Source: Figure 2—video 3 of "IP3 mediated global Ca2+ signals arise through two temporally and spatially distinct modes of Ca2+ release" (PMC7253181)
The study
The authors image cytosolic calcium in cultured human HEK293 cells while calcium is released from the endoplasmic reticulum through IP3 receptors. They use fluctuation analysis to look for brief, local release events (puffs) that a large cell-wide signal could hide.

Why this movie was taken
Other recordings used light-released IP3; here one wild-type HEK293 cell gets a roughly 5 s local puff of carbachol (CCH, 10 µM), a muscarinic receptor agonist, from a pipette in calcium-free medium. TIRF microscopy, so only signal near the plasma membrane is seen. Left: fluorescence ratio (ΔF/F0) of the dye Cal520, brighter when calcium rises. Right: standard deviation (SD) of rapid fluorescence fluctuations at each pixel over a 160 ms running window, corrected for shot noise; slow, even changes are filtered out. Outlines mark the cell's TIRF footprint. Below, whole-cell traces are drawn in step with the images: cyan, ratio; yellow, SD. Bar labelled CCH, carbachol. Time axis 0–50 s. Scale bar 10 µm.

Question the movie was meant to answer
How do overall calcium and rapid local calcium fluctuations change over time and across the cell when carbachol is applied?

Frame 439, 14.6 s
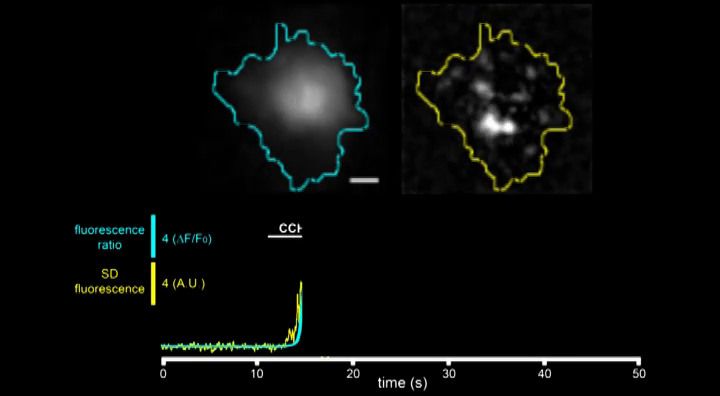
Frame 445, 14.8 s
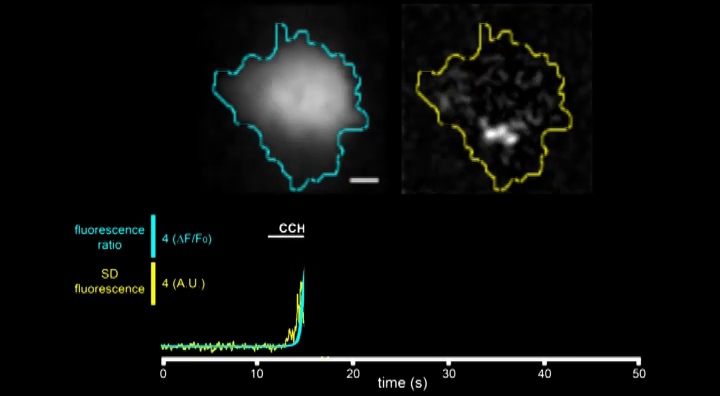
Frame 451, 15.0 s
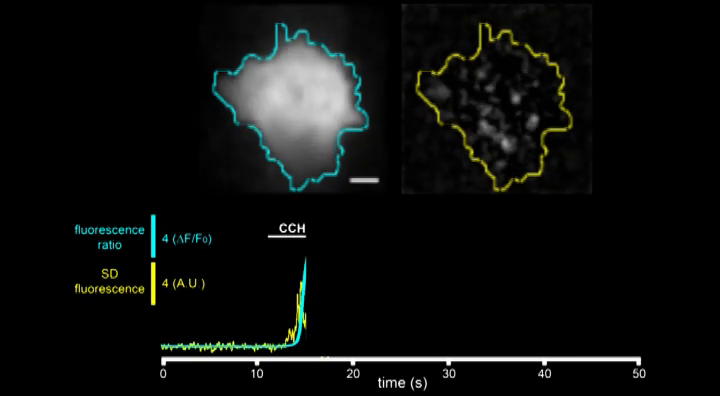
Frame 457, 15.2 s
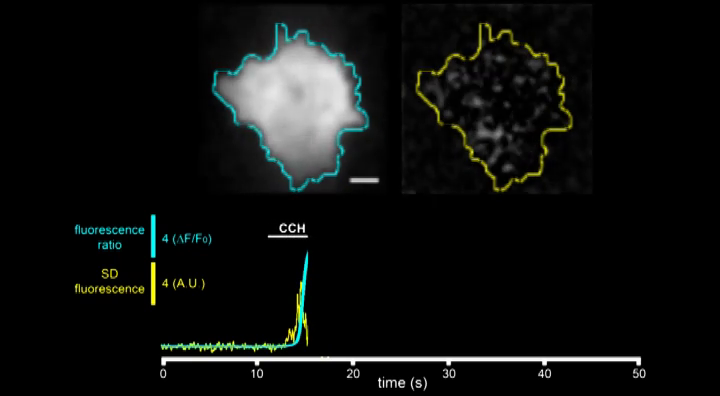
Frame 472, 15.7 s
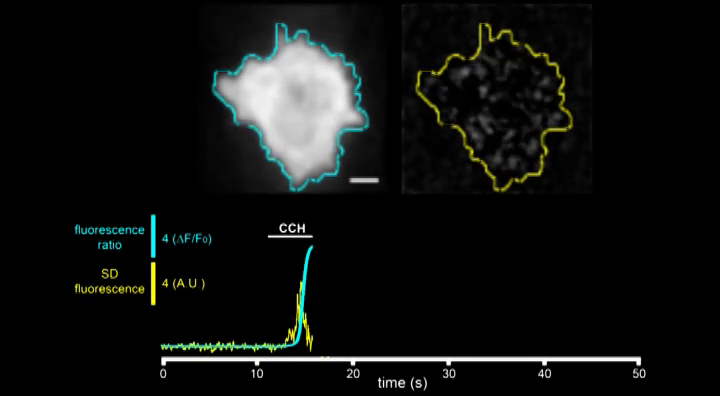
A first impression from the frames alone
Flicker collapses while cell calcium is still climbing steeply. Frames: whole-cell SD peaks near 14.6 s and is near rest by 15.2-15.5 s, while the ratio goes on from roughly half its maximum to its crest near 16.1 s. The lower lobe fills in this period with few SD foci although it is not yet bright, so local dye saturation explains the missing flicker less well there. Inference: much of the calcium enters in a temporally smooth way, or from outside the TIRF layer, after punctate release has ended. The background poses this question but does not supply the mechanism.

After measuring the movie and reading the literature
Calcium flicker fades before the calcium peak
In one carbachol-stimulated cell, a burst of brief local calcium releases fades before overall calcium reaches its crest, which is already a central result of the source paper.

Carbachol makes this HEK293 cell release stored calcium. The first reader saw local flicker collapse while overall calcium still climbs, and proposed that later calcium enters smoothly or from outside the imaged layer. The mechanism cannot be tested in this movie: it has no store signal, no low-affinity dye and no interior view.

Several measurements go against the reader's wording. By 15.2-15.5 s the whole-cell ratio is already 0.89 of its crest, and its rate of rise peaks 0.1 s after flicker and falls with it. The lower lobe, offered as the best evidence against dye saturation, does flicker weakly: +10.0 grey levels at mid-rise against +5.2 at the same brightness on the decay (z 3.1, three rising frames). The side lobe flickers clearly.

What stands, in 1 of 1 carbachol cell, is the order of events. Flicker peaks at 14.73 s with the ratio at 0.38; the crest comes at 16.23 s. I compared flicker on the rise with flicker at equal brightness on the decay. The excess is large up to ratio 0.65 (z above 10 from ratio 0.10), smaller to 0.85 (5.6), and gone at the crest (0.1). In the core it is already gone at ratio 0.65-0.85, on two frames, while that region still rises at 82% of its top rate.

Could the flicker peak be the filter's response to a steep smooth rise? At the median local speed the simulated leak is at most 0.0052 ΔF/F0, against 0.025-0.075 for model puffs. In the fastest 1% of pixels it could reach 0.038, so it is not excluded there. It cannot make the main peak, because the band has three times the core's flicker at no higher rate of rise.

In the other movies flicker peaks before the crest in 5 of 5 replete-store IP3 responses, and clearly collapses in 4 of 5; the slow cell fades gradually. No flurry appears with ionomycin, a depleted store or no stimulus, one cell each.

The paper reports this as a main claim. Figure 2F is this cell and 2I is twelve cells. Further carbachol figures show the same order. Low-affinity dye, light-sheet imaging, store depletion and flux analysis support a smooth second mode. Two limits remain: a puff can occur at the crest, and the depleted cell's flicker trace drops below baseline, so a low reading is not proof of no puffs.

The nearest other paper I opened, PMC5702060, lost sight of puffs once the global signal began. The finding is essentially right, overstated in timing and place, and already published.

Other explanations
1) Dye saturation hides puffs. The reader's lower-lobe argument against it is weak (small excess flicker there). Against it: ionomycin maximum about 19 ΔF/F0, fluo8L, puff at ΔF/F0 about 8. About 5%.
2) Smooth steep rise leaks into the SD filter. Simulated with an assumed 9 ΔF/F0 logistic rise: at the whole-cell 20-80% time of 0.6 s, leak is at most 0.0024; at the median local 0.5 s, at most 0.0052; at the fastest 1% of pixels, 0.3 s, 0.014 (zero-phase) to 0.038 (causal). Assumed puffs of 0.1 and 0.3 ΔF/F0 give 0.025 and 0.075. So leak is small for most pixels but not excluded in the fastest ones, perhaps including the left-lobe transient. The band has 3 times the core's SD at no higher dR/dt, so leak cannot be the main peak. About 5%.
3) Residual noise or over-correction masks weak puffs at high brightness. SD at the crest equals SD at matched brightness on the decay, but puffs could be equally masked in both. About 10%.
4) Puffs beyond the TIRF layer: light-sheet argues against it, for i-IP3, not carbachol. About 5%.
5) Spread from the band fills the lower lobe: not modelled; half-rise moves about 16.6 µm in 0.5 s. Contributor about 30%.
6) Calcium entry: Ca-free bath with EGTA. Under 2%.

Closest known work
PMC7253181 (source, opened): same cell, same result and same interpretation, plus controls. What is left as new: only the within-cell regional difference in the timing of flicker, in one cell. PMC5702060 (opened by keyword passages): CCH puffs in Cal520-loaded HEK293 cells by TIRF; global signals ended the ability to resolve puffs, so whether puffs stop is not shown. PMC3364945 (opened by keyword passages): model of different termination of puffs and waves, by Ca inhibition and IP3 unbinding; no imaging. PMC6127726, PMC8302619, PMC5686115: search abstracts only, not opened.

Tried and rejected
Withdrawn from my first draft: 'lower-lobe flicker never exceeds its plateau' (checks contradict it), and filter leakage 'rejected' outright (not excluded for the fastest pixels). Failed: first mask; blob counts contaminated by the outline; trace digitisation; in a check the ratio values for slow, intermediate, replete, depleted and raw i-IP3 are unreliable; late-level digitisation in a check was contaminated by yellow labels and cyan overlap and is not used. Because of this I no longer rely on any digitised trace. A check ran out of memory.

